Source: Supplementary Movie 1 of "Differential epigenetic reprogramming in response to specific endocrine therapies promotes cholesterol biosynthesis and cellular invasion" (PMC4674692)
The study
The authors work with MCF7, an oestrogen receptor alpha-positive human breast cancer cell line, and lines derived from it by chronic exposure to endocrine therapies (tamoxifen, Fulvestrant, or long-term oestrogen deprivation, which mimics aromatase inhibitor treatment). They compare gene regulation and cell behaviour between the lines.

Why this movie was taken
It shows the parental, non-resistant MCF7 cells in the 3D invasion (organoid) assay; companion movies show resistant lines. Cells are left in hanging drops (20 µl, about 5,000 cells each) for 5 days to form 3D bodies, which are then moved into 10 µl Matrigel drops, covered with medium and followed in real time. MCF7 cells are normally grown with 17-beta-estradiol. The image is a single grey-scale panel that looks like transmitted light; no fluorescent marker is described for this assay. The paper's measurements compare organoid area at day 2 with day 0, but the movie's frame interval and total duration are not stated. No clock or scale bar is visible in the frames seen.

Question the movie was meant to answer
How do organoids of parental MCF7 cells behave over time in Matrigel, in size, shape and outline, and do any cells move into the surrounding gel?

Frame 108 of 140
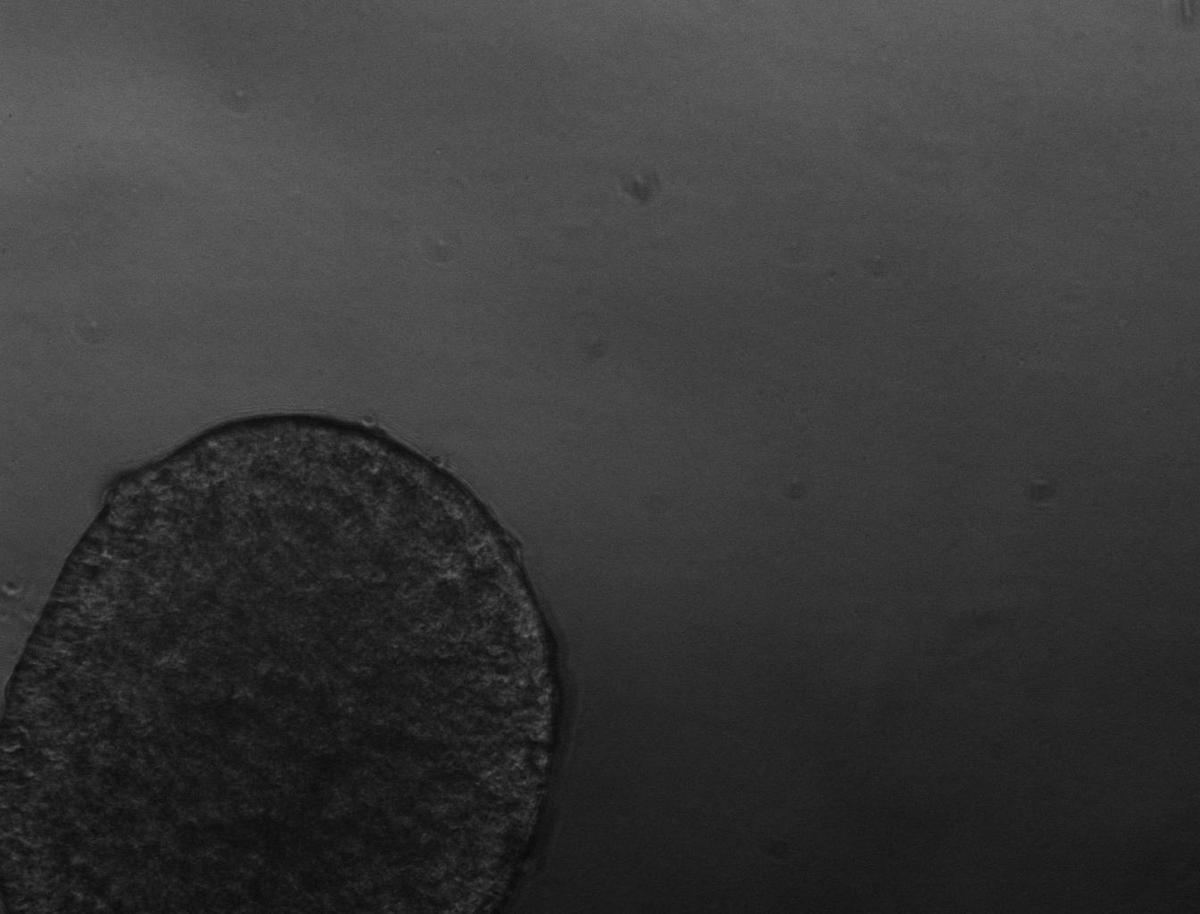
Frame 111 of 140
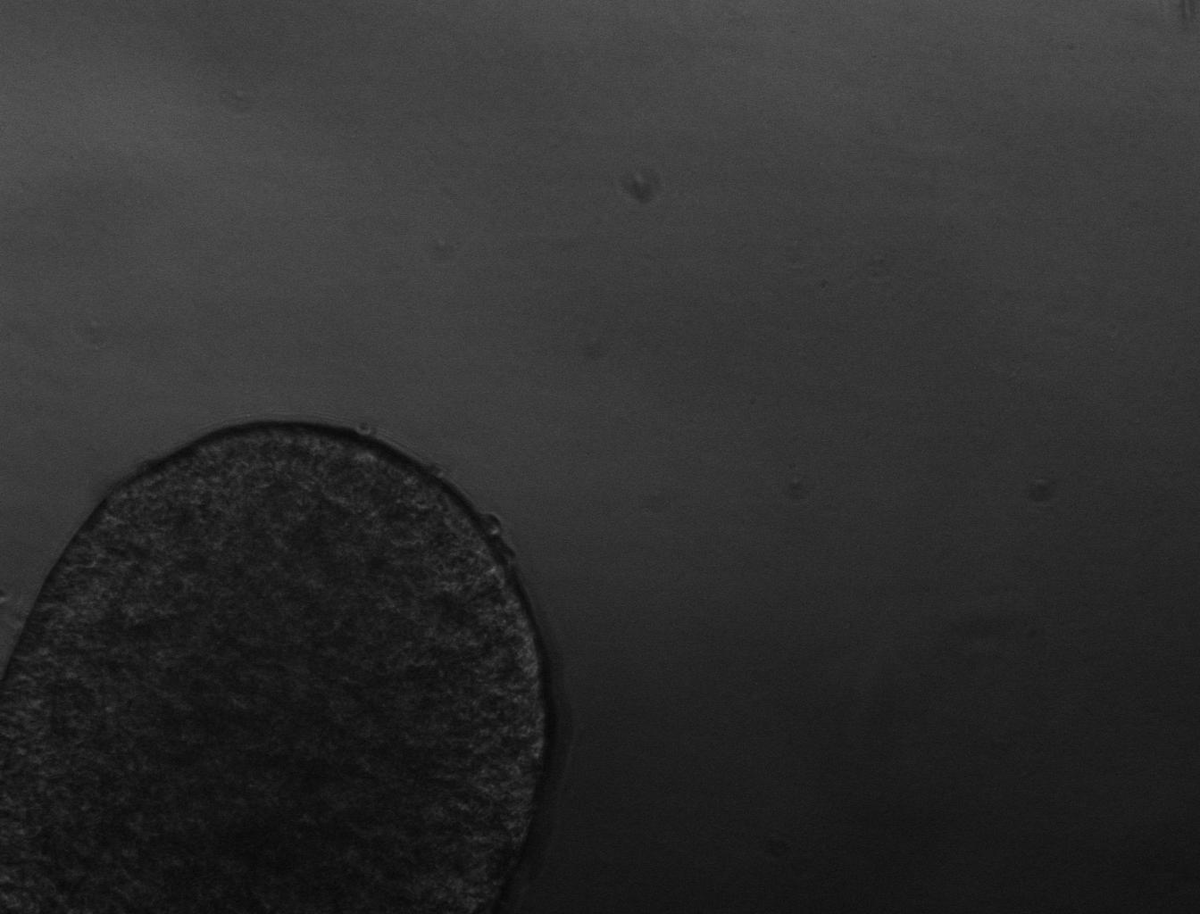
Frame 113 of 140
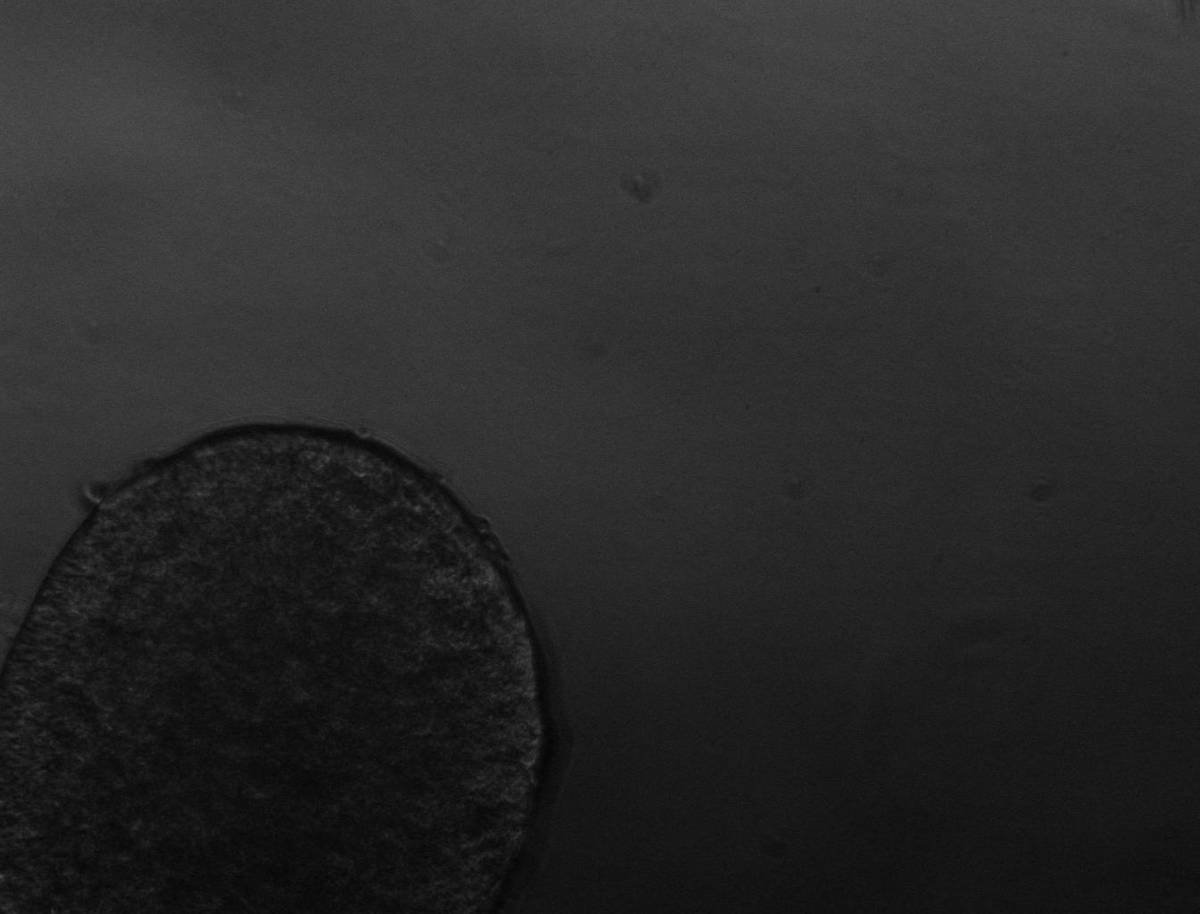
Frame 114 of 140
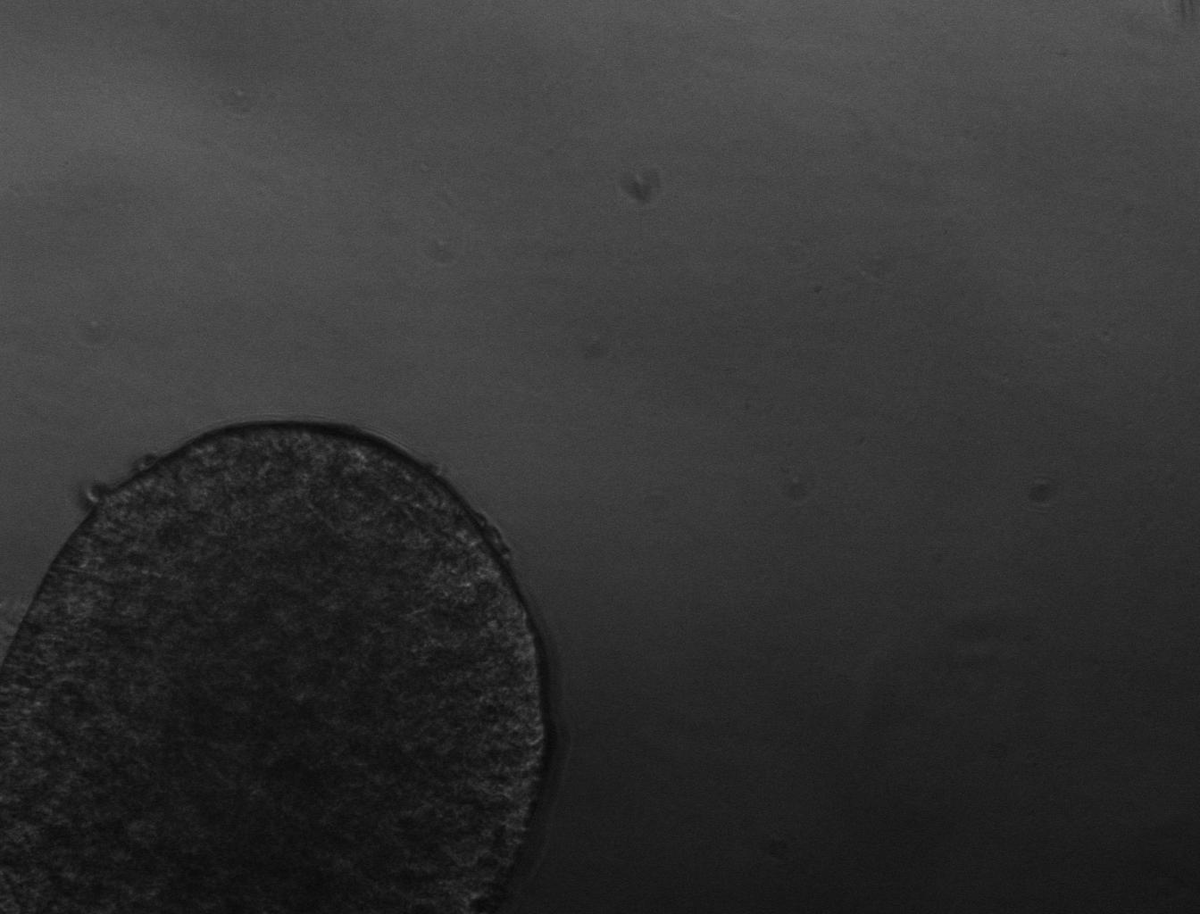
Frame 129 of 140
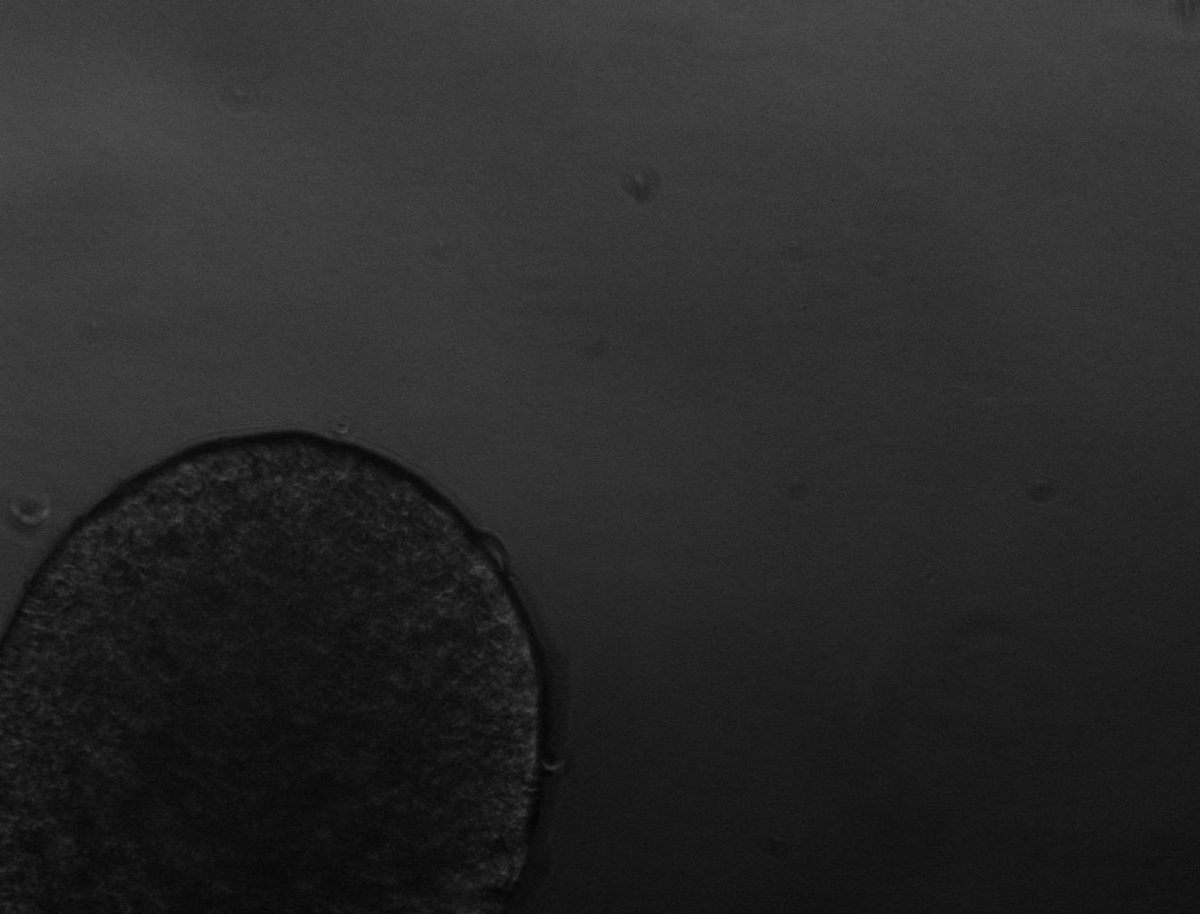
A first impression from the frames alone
One body leaves the surface by a short jump, then stops in the gel. Seen: a round body touches the shoulder from 122 to 124, moves away by slightly more than its diameter by 129, then moves little more than sample drift. Drift and the shoulder's advance explain only part of the travel. No elongated protrusion or following strand is visible. Inference: this burst and arrest fits expulsion of an extruded or dying cell better than steady migration. A rounded (amoeboid) cell that is briefly motile, or release of local pressure, remains possible. It is the only clear exit candidate in a non-resistant line and bears directly on the invasion question.

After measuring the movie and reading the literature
A shed cell hops off, then stops
In one movie, one round, roughly cell-sized body resting on the side of a breast cancer cell ball moves off in two quick hops by about one and a half of its own widths and then stops relative to the ball, which fits a shed or loosely attached cell better than invasion, although nothing shows whether it is alive.

One body in one movie supports the observation; its cause is untested. There is no nuclear or death marker, no scale bar and no stated frame interval, and the exit from the tissue was not filmed.

In the parental MCF7 movie a ring-like body about 22 px wide sits against the upper-left shoulder at frames 122-124, then separates and stays apart to frame 140. Because the organoid drifts, I measured the body against neighbouring tissue. The far specks are no reference: they do not move and recur at one offset in the MCF7F movie, as optical dirt would. In the tissue frame the body travels about 48 px between 122 and 131, half outward and half along the flank. Two tracking methods agree on two hop episodes, with steps up to 15 px at 123-125 and 10 plus 12 px at 127-129, and little between. Over the next four measurable intervals there is almost no net motion against the tissue. A second gel body gave at most 5.0 px per step in 28 steps. The refocus at 138-139 shifts the rim by at most 7 px, so focus does not explain the travel.

Several results limit the reading. The second gel body crept about 16 px outward over 31 frames, so slip at the margin is real. A bump at the same shoulder at 113-118 would be carried to within 10 px of the ring, which is compatible with one object but not proof. Other round bodies come and go on this flank, so this is not the only candidate. In MCF7F a body separates from a bud and later looks like a faint ghost, but tracking did not show it stopping relative to the bud. The hop-and-stop pattern is therefore shown in none of five other movies. MCF7T and LTED showed nothing obvious at every fourth frame, too coarse to prove absence.

Passive release of an extruded or loosely attached cell is most economical; debris slipping outside the organoid is a close second. A briefly motile rounded cell is possible but not required: there is no protrusion, trail or renewed movement.

The paper says MCF7 organoids do not spread and plots area only; Supplementary Fig. 1 is a different assay. Basal extrusion of dying cells into matrix is filmed with caspase confirmation in MDCK cysts (PMC6030118). What is left is one more instance, useful as a caution against counting separated bodies as invasion.

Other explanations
(a) Debris or a dead cell already outside, slipping along the surface as organoid, gel and focus shift (about 28%). For: already outside at 122; path partly tangential; the control gel body crept 16 px. Against: its 28 steps never exceeded 5.0 px, against hops of 10-15 px. (b) Live rounded (amoeboid-like) cell moving briefly (about 10%). For: saltatory steps, intact round outline. Against: no polarity, shape change or renewed motion in the four later intervals; n=1. (c) Focus or drift artefact (about 2%). Against: tissue-frame subtraction, two tracking methods, refocus shift of at most 7 px. (d) Bleb, vesicle or bubble (about 5%): no scale bar, so cell size is an inference.

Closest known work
Nearest: PMC6030118 (passages opened): bright-field time-lapse of MDCK cysts shows basal extrusion of cells into the surrounding matrix after etoposide, caspase-3 confirmed; it also mentions occasional dissemination of dying cells in MCF10A spheroids and MDCK cysts. Same: a cell leaves a 3D epithelial body into gel. Different: other cell lines, induced damage, markers. Left as new: only a tissue-frame record of two hops and a stop for one body in MCF7. PMC3938721 (passages opened): single amoeboid-shaped cells leave ovarian ES-2 spheroids in collagen, enhanced by mDia2 loss. PMC8564056 (passages opened): MDA-MB-231 cells detach rapidly and go on invading as single cells in low-density collagen; here the body stops. PMC9611733 (passages opened): MCF-7 spheroids, no shedding described in the passages returned. PMC3087322 (abstract only): rare MCF-7 cells with higher Matrigel invasive ability.

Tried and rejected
Far specks as drift reference: rejected; a first speck track used wrong coordinates. Texture mask and ray edges for body-to-edge distance: failed (mask swallowed the body, rays jumped). Tissue flow across 138-139 fails at the refocus, so no tissue-frame value is given there. Focus as cause of the travel: rejected. MCF7F co-motion, claimed in my first draft: withdrawn, the measurement went against it. Control limit of 2.8 px per step: widened to 5.0. Automated lower-rim readings at 135-136 failed on the blurred ring.

